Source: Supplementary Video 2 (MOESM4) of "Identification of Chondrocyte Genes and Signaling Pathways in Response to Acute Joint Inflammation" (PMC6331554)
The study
The authors culture cartilage explants from the knee joints of young cattle (3–6 months old), expose them to the inflammatory cytokine IL-1β as a model of acute joint inflammation, and examine gene expression, matrix, mechanics and calcium signalling of the chondrocytes still in their tissue.

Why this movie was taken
It is the IL-1β-treated example; a companion video shows untreated cartilage. By the methods, explants had 48 h of IL-1β (1 ng/mL), were halved axially and loaded with the calcium dye Fluo-8 AM (green, brighter when intracellular calcium rises). Chondrocytes in the centre of the cut face were imaged by confocal microscopy, with no stimulus applied during recording. Single panel. The original recording was one image every 1.5 s for 15 min; this file has only 83 frames, so its real frame interval is uncertain. No clock or scale bar is visible.

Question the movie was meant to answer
Do chondrocytes in IL-1β-treated cartilage show spontaneous calcium changes, in how many cells, and with what size and timing?

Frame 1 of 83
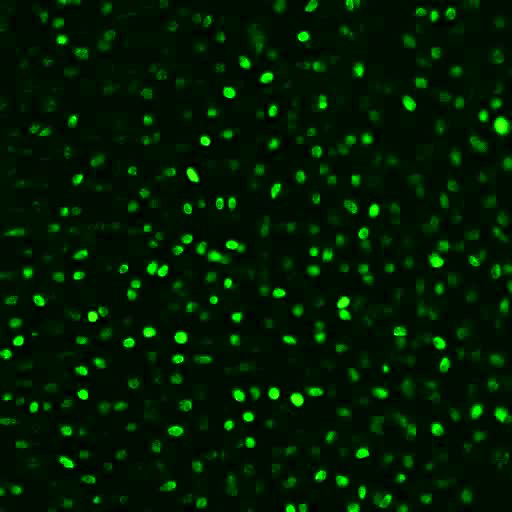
These are chondrocytes still embedded in the cartilage of a young calf knee, exposed on a cut face after 48 h of IL-1β. Single rounded or oval cells, with an occasional close pair that may be recent daughters, are separated by dark, unlabelled matrix. That is the usual cartilage arrangement: sparse cells maintain a collagen and aggrecan network without blood vessels or nerves, and each works largely alone.

Chondrocytes keep resting cytosolic calcium low. In other work, brief rises come from IP3-driven release from the endoplasmic reticulum and from entry through store-operated, TRPV4, Piezo or purinergic channels, then pumps clear the calcium. IL-1β drives chondrocytes toward matrix breakdown, and the movie asks whether cells treated with it still signal spontaneously, without any stimulus during recording.

Many cells have retained Fluo-8, which suggests that their esterases work and their membranes are intact. Their signal varies widely, from a few very bright cells, including a large one near the field's edge, to many dim ones. Bright cells may be caught mid-transient, but dye loading, depth below the cut or damage from halving could produce the same spread. One frame therefore gives only a starting level; a spontaneous signal must appear as a cell's own rise and fall.

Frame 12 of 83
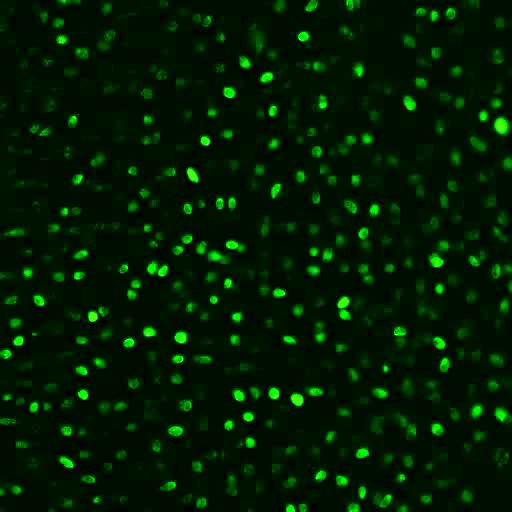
One chondrocyte fires a clear spontaneous calcium signal here while nearly all the others hold steady. This modestly lit cell, immediately next to the bright, irregular cell toward the field's edge, brightens by more than half within one frame (frame 6), holds that level for about six frames and is just starting to fall at the end. Its neighbours do not change, which argues against drift in focus or illumination. A step up to a short plateau fits calcium released from the cell's own stores or entering through its membrane channels faster than pumps remove it; the frames cannot say which. A cell in the small cluster near the bright close pair also brightens slightly from about frame 8, probably a weaker rise of its own. No wave spreads, as expected for cells that lack direct contacts in their matrix (PMC5719003).

The large, very bright cell stays bright throughout, which makes a brief transient less likely there. Heavy dye loading or sustained high calcium, perhaps from cutting damage, would explain it better, although its signal is saturated and could hide small changes. The uncertain frame interval prevents timing the rise in seconds, and one treated sample alone cannot credit it to IL-1β.

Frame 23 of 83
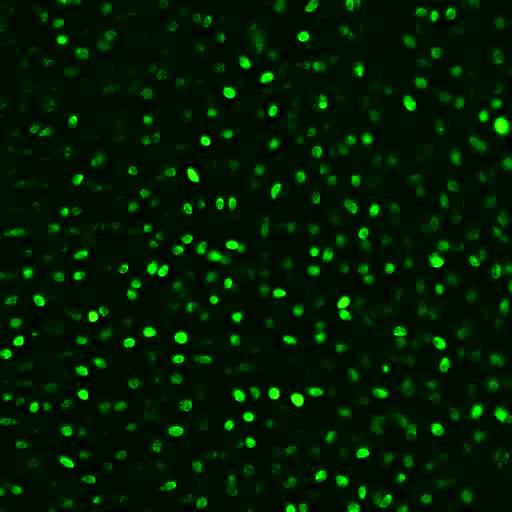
Two chondrocytes show clear, separate calcium changes here. The cell that fired beside the bright, irregular cell recovers: it falls steeply around frame 13, then settles somewhat above its starting level, so its earlier rise was a transient that the cell could clear, probably through SERCA and PMCA. A second cell, just inward of that irregular cell, starts its own signal: it brightens by about half within one frame (frame 16), climbs further by frame 20 and begins to ease back by the end. Neighbours of this second cell do not follow, so these look like independent signals, not one wave.

In the small cluster near the bright close pair, one cell's slight rise has faded and the cell beside it begins to brighten near the end. Elsewhere the very bright cells stay bright and the dim ones stay dim, so most of the spread in Fluo-8 signal is a lasting difference in loading, depth or cutting damage. Sparse firing alone does not show suppression by IL-1β: even in healthy human deep-zone cartilage about half the cells responded in a 15-minute recording (PMC5719003).

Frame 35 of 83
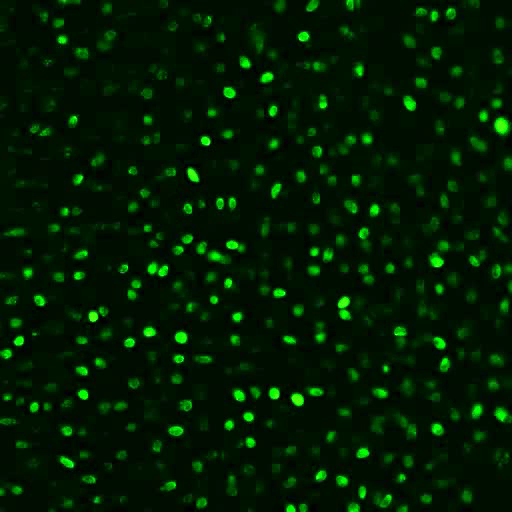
The small chondrocyte just inward of the bright, irregular cell fires again. It first completes its earlier recovery partway, then brightens sharply at frame 30 to nearly the top of the display and falls back within about three frames. A second rise after partial recovery means that its calcium source was available again and its clearance still works, as store refilling and renewed IP3 receptor or channel opening would allow; the frames cannot tell these apart.

A different cell, in a sparser area nearer the field's border, flares for a single frame (frame 32) to about twice its level and then stays slightly raised. It is probably a very short transient, though one frame is thin evidence. In the cluster near the close pair, two adjacent cells each brighten modestly and ease back, peaking about three frames apart. That closeness might reflect weak local coupling by released messengers such as ATP, but it could be chance.

Most other cells keep their level, including the large bright cell and the close pair, and there is no general decline yet. Calcium leak and clearance are therefore probably balanced in most cells, while a few fire on their own.

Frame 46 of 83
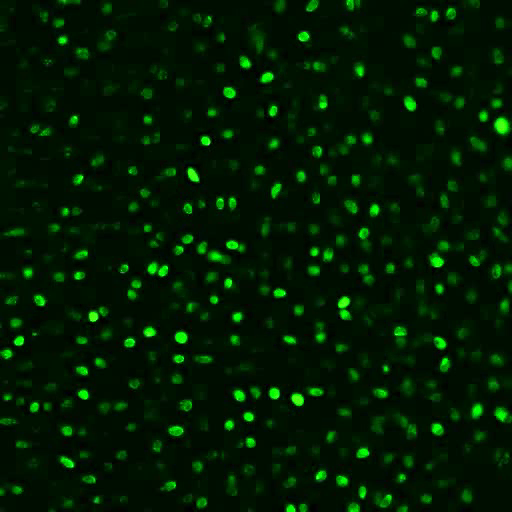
Three chondrocytes raise calcium within a few frames of each other. The strongest, a small cell beside the elongated cell near the middle of the field, about doubles in brightness within one frame (frame 38), holds for a second frame, and then declines over roughly eight frames to near its starting level. Two frames after it starts, a more distant cell brightens by about half and recovers within five frames, and a third, not far from the first, brightens more weakly and declines slowly. The elongated neighbour does not rise and cells lying between do not follow, so a travelling wave is unlikely; near-coincidence could be chance among independently firing cells.

A quick rise with slower decline fits a burst of store release or channel entry that outpaces the pumps, after which SERCA and PMCA gradually clear the calcium. The frames cannot identify the source.

Nearly all the other cells, including the very bright ones, hold steady, and the cell that fired repeatedly earlier stays quiet here. Unstimulated signalling therefore continues in this IL-1β-treated tissue, but in few cells at a time; the rises took seconds or about ten seconds depending on the true frame interval.

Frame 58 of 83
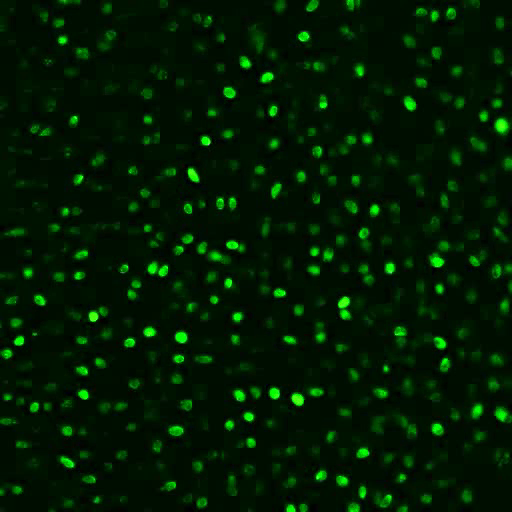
The small chondrocyte just inward of the bright, irregular cell fires two more times, its third and fourth rises so far. It starts near its resting level, about doubles at frame 50, returns almost to rest by frame 53, and about doubles again at the last frame. Its neighbours keep their levels, so a focus shift or a spreading wave is unlikely.

Repeated rises suggest a cycle: calcium is released or enters, pumps clear it, and the cell recovers enough to fire again. In other work, IP3 receptor feedback and store refilling can set such a rhythm. This cell's rises began at frames 16, 30, 50 and 58, so the gaps of 14, 20 and 8 frames are irregular, more like repeated chance triggering than a steady oscillator. The last gap is roughly 90 s if the file spans 15 minutes or 12 s at 1.5 s per frame.

One cell of the small cluster near the close pair also brightens again, modestly, around frames 53–57. The large, very bright cell still has a saturated centre, but its glare shrinks through the interval, so its signal is probably already falling. Most other cells remain quiet.

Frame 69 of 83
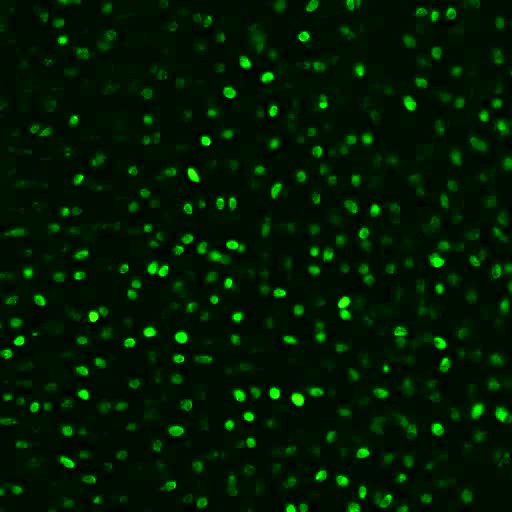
The large, very bright chondrocyte near the field's edge loses about two thirds of its Fluo-8 signal, while nearby cells keep theirs. Its saturated centre holds at first and then drops steeply from about frame 65, so the cell continues the decline its shrinking glare had suggested and now looks smaller for the same reason. Heavy dye loading alone no longer explains it. Its pumps may have cleared a prolonged calcium load, or a damaged membrane may have let dye escape. A later rise would favour recovery; lasting dimness would leave both possible, and one dye cannot separate calcium from dye loss.

The small cell inward of the irregular cell ends its fourth rise within one frame and then stays dim, below the level it held between rises. Clearance that outlasts the release, or stores refilling strongly, could produce such an undershoot; some loss of dye is also possible. Meanwhile another cell, in the sparse middle of the field, fires one transient, brightening by nearly half at frames 60–62 and recovering at frame 63. Its neighbours change little, and most other cells remain quiet apart from a slow dimming of about a tenth since the start, probably bleaching or slight focus drift.

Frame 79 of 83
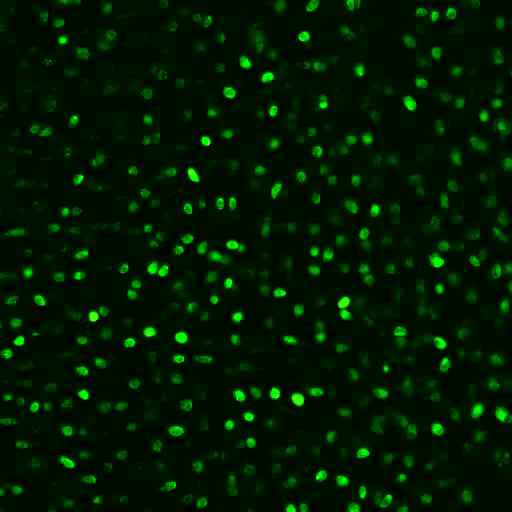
The large chondrocyte near the field's edge continues to lose Fluo-8 signal, but more slowly. Its remaining bright centre dims until about frame 75 and is then level, near the brightness of ordinary neighbours, which hold steady. A fast fall followed by a slow tail fits pumps and exchangers clearing calcium, with less left to remove as the cell nears rest. The cell still holds dye, which argues against complete membrane rupture, where the signal would be expected to nearly vanish. A slow leak through a damaged membrane remains possible, and no new rise confirms recovery.

Elsewhere no chondrocyte shows a convincing rise and fall, and the cell that fired four times stays at its low level. Its rises now look like an irregular run that has stopped, at least for this stretch. The quiet at the very end says little, because the last few frames are almost exact repeats. Spontaneous signalling in this IL-1β-treated tissue is therefore present but sparse.

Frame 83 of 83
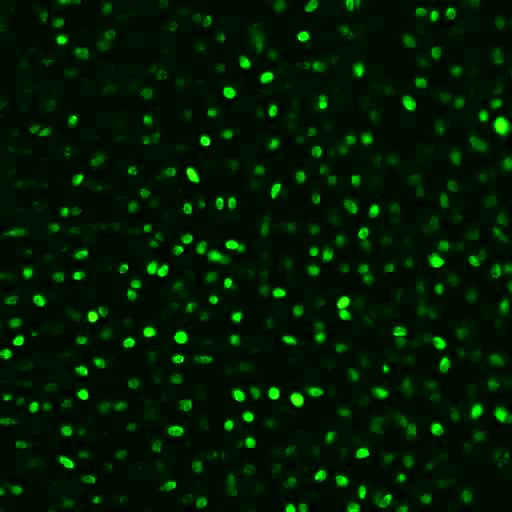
The chondrocytes give no new information in this last stretch. Frames 79 to 82 are practically the same image, with the large cell near the field's edge still dim and all its neighbours unchanged. In frame 83 that cell is suddenly as bright and broad as at the beginning, but this is almost certainly the movie wrapping back to its start, not a calcium rise. The tissue jumps back to its opening position in the same frame, and dozens of other cells shift brightness together toward their early values, including cells that had fired and settled at a different level. Independent chondrocytes would not do this at once.

The large cell's return therefore cannot show renewed calcium entry, nor that it kept its dye. Its fade stays open to two readings: clearance of a long calcium load, or loss of Fluo-8 through a damaged membrane.

One IL-1β-treated cell clearly raised calcium repeatedly without stimulus, one in the cluster near the close pair did so more weakly, a handful did so once, and most stayed quiet to the end of the usable recording.

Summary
Chondrocytes sit singly or in close pairs within their matrix and keep cytosolic calcium low by balancing leak and entry against pumps. Over 82 usable frames (about 15 min if the file spans the recording, or 2 min at 1.5 s per frame), most IL-1β-treated cells hold a nearly steady Fluo-8 level, dimming by about a tenth. About 11 of roughly 270 visible cells rise and fall on their own. One fires beside the bright, irregular cell at frames 6–12. A small cell just inward of that irregular cell fires four times, beginning at frames 16, 30, 50 and 58, then drops below its resting level and stays quiet. Two adjacent cells near the close pair rise modestly, one of them repeatedly. Others fire once, at about frames 32, 38, 40 (two cells) and 60; two very dim cells also flicker up. The large bright cell near the edge is saturated, shrinks in glare from about frame 50, and loses most of its signal by frame 75. No wave spreads. The last frame is almost certainly the opening image again, so the large cell's return there is not a calcium event.

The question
Yes: chondrocytes in this IL-1β-treated cartilage show spontaneous calcium changes, but in few cells, about 4% (11 of 271) by a complete rise and fall of at least a tenth of the display range. The strongest rises about double the displayed signal, usually within one or two frames, and the typical width is four to five frames (about 50 s or 7 s, depending on timing). About a third of the frames repeat the one before, so short events are timed only to a frame or two.

The untreated companion video is far more active. By the same rule about 25% of its cells (59 of 236) rise and fall, and 22 do so more than once against 2 here. Stricter thresholds keep the difference near sixfold. The pair therefore fits reduced spontaneous signalling after IL-1β. It does not prove it: each is one chosen field, with different magnification, unknown display scaling, compression and uncertain intervals, and saturated cells (about 20 here, 30 there) could hide activity. In other work, severely degenerated human deep-zone cartilage also had fewer responding cells than healthy cartilage, about 25% against 47% (PMC5719003).

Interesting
One cell fires four times while most never fire, with gaps of 14, 20 and 8 frames. This looks like irregular, repeated triggering in a cell that is closer to threshold than its neighbours. I am confident of the four rises, not of their source. Longer recordings with IP3 receptor inhibition, SERCA blockade or calcium-free medium would test it.

The large cell stays saturated for more than half the movie, then fades. It may end a long calcium plateau, or lose dye through a membrane damaged by cutting. I am confident of the fade, not its cause. A ratiometric dye plus a membrane-integrity dye would separate these.

Active cells generally do not recruit neighbours, so signalling looks largely cell-autonomous. Two adjacent cells near the close pair do brighten within about three frames of each other, which leaves room for weak coupling through released ATP or for chance. Stimulating one cell, with and without purinergic blockers, would test this.

If IL-1β does quiet these cells, the change could lie in stores, channels or pumps. Comparing store content and entry in treated and untreated halves of one explant would show which.

